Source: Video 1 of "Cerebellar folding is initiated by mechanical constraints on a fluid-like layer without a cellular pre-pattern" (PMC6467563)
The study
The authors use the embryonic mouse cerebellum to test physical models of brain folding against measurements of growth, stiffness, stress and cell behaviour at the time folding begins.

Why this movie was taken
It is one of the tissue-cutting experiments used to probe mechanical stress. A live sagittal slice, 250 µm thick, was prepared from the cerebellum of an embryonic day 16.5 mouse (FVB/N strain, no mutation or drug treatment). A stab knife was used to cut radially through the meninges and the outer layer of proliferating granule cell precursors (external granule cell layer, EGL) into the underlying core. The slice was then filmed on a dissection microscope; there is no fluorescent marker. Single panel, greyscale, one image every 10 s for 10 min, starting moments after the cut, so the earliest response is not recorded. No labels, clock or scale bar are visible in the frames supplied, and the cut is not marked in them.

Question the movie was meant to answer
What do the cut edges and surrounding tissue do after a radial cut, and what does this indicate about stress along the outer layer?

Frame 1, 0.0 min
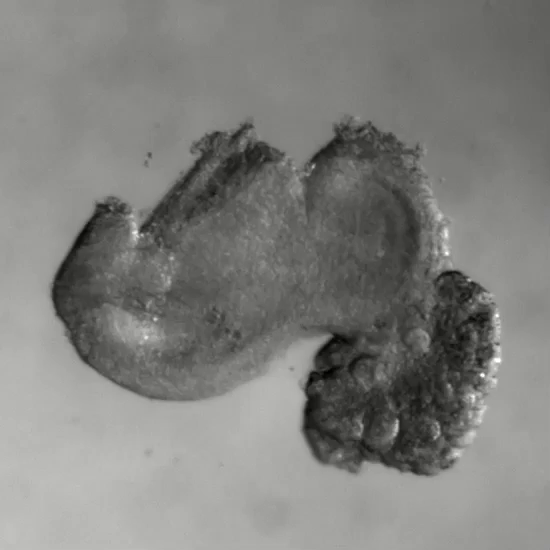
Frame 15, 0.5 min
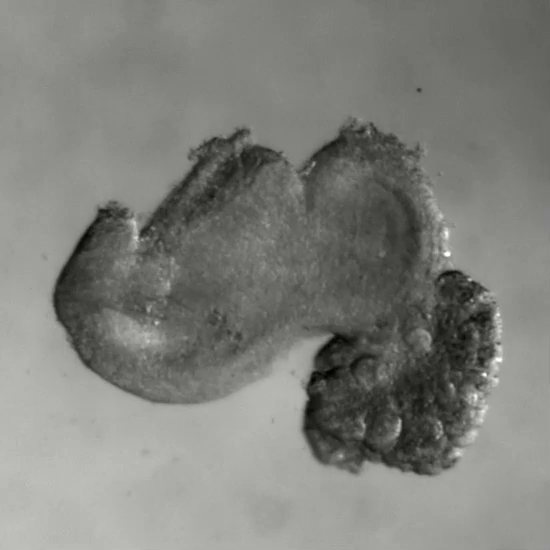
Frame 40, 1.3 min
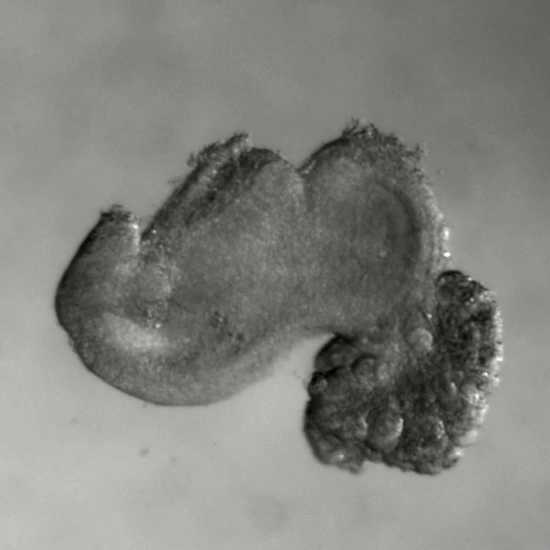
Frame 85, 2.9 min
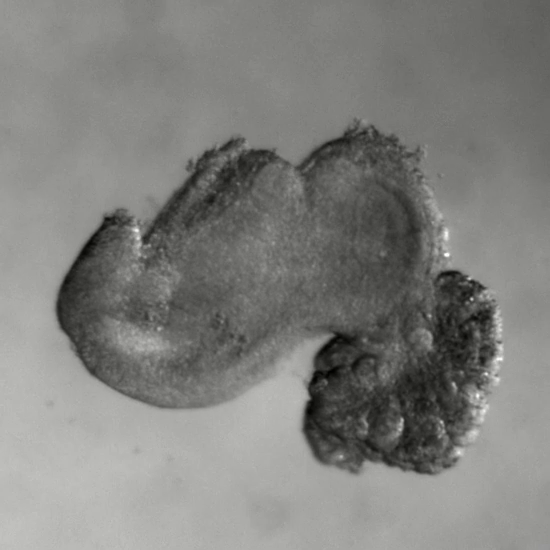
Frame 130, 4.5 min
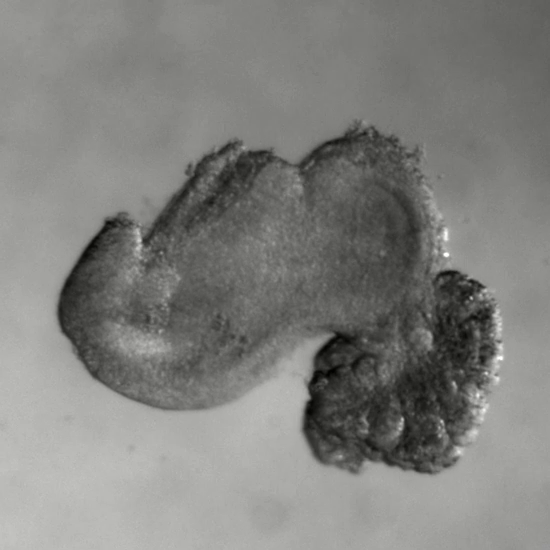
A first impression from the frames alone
The narrow cleft may be a fold that unbends after a cut elsewhere, not the cut itself. The cleft's floor hardly moves in the field while the central shoulder sinks toward the ventricular side. The cleft therefore loses roughly half its depth on that side, and the dark slit below it becomes less distinct. Its shoulders are smooth and rounded and show no coarse debris. The wide notch instead has one steep bright face that lines up with a rough strip deep into the core, which looks at least as much like a blade track. If the notch is the cut, the cleft is a remote crease that opens when the outer layer is severed some distance away, so stress along the outer layer may have helped hold the crease shut. This is inference, and it reverses the notes' preferred reading. The apparent rise of the cleft floor would then be mostly its shoulder coming down, with no need for core tissue to bulge out.

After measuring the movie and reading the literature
The narrow cleft is the knife cut
The narrow cleft in this slice of embryonic mouse cerebellum is the knife cut itself: the authors' picture taken before cutting shows a smooth surface there, while the wide notch at the front, suspected of being the cut, was already present.

Two tests could not be run: figures were matched to the movie by eye, not by pixel registration, and no marker shows whether EGL or meninges are severed. All movie measurements come from one slice.

The first reader proposed that the narrow cleft is a natural crease, opening because the outer layer was cut elsewhere, at the wide anterior notch. It is not.

Part of the description is right. Over ten minutes the cleft loses more than half its depth on the central side (about 34 to 13 px), its wedge widens from about 100 to 116 degrees, and its slit fades. The central block turns 5.0 degrees (4.4 to 5.7) while the posterior lobe barely turns. The slice does hinge there.

Two parts are wrong. The floor is not still: its outline rises 12 px and 7 of 7 tracked points near it move upward. At the posterior lip and left wall the rise survives subtraction of either block's motion, though the slit tip hardly moves. Nor are the shoulders unbroken: the dark outer layer stops abruptly on the central side, with pale tissue and bright fragments beside the slit. Outer-layer landmarks across the cleft separate in 9 of 9 pairings, fast and then slowly, whereas the notch narrows in 9 of 9.

The paper settles it. Figure 2F is this slice before cutting. Its surface is smooth and convex where the cleft later appears, a dashed line marked 'cut' crosses that place, and the notch is already there. The reader named a pre-cut image without a cleft as refuting. Both radially cut slices shown before and after agree (2 of 2). The E16.5 surface is smooth in the paper's histology and in an independent study. Video 2 is a horizontal cut and cannot test the claim.

Why the cut opens is untested here. The paper infers circumferential tension. Some results complicate a simple reading: deeper slit walls close in 7 of 9 pairings, and 4 of the paper's 10 radial cuts narrow after time zero. The core may be compressed beneath a tensed outer layer, but swelling, wound response and free rotation on the dish remain possible. The authors' stills already mark the raised floor. As posed, the finding is a misidentified cut site and merits no follow-up.

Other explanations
1. First reader's reading (notch is the cut, cleft a remote crease that unbends). For: a real hinge at the cleft, 5.0 vs 0.4 deg; rough bright notch face. Against: pre-cut image; notch narrows in 9 of 9 pairings (weak alone); E16.5 surface is smooth in the source histology and in an independent paper. Under 1%.
2. Cut placed in a slight pre-existing crease. Against: pre-cut outline smooth and convex at the dashed line. For: small inward folds of the Purkinje layer exist at E16.5 under a smooth surface and would not show here. About 2% for a surface crease below figure resolution.
3. Shallowing is only rotation or tilt. For: anterior body moves up to 25 px while the posterior lobe stays; slit tip almost still. Against: lip and left-wall core rise 5 to 11 px relative to either block. A contributor; about 10% as sole cause. Out-of-plane tilt was not testable.
4. Core swelling, wound response or core compression rather than outer-layer tension. Not separable here; about 25 to 30% as a substantial contributor (judgement, not measurement).

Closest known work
PMC6467563 (opened; the source): same slice, cut and opening, with the pre-cut image that fixes the cut site. Differs from the candidate in placing the cut at the cleft. Nothing in the candidate is left as new.
PMC2246128 (opened): the mouse cerebellar surface is smooth at E16.5 and first indented at E17.5 (Swiss Webster mice, not FVB/N); speaks against a deep natural crease; the passages read involve no cutting.
PMC7385016 (not opened; abstract opening only): residual stress from opening angles in the left ventricle; same logic, another organ.
Xu et al. 2010, ferret cortex cutting: known here only from the source's citation; not found by search.

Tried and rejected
Sought opening of the notch, as a fresh cut in a tensed layer might show: 0 of 9 pairings opened. This is weak alone, since cuts can close (4 of the paper's 10 radial cuts). Sought opening of the slit walls: only 2 of 9 pairings opened, against a cut opening to its full depth. Tested floor rise as frame motion by subtracting either block: rise remains at lip and left wall, but is within error at the slit tip. Positive control: in Video 2 the limb freed by the horizontal cut moves about 66 px while a dish scratch moves about 3 px. Shoulder heights spoiled by debris at thresholds 10 and 20 were not used. Not possible: pixel registration of Fig. 2F to the movie, and staining of the cleft floor.

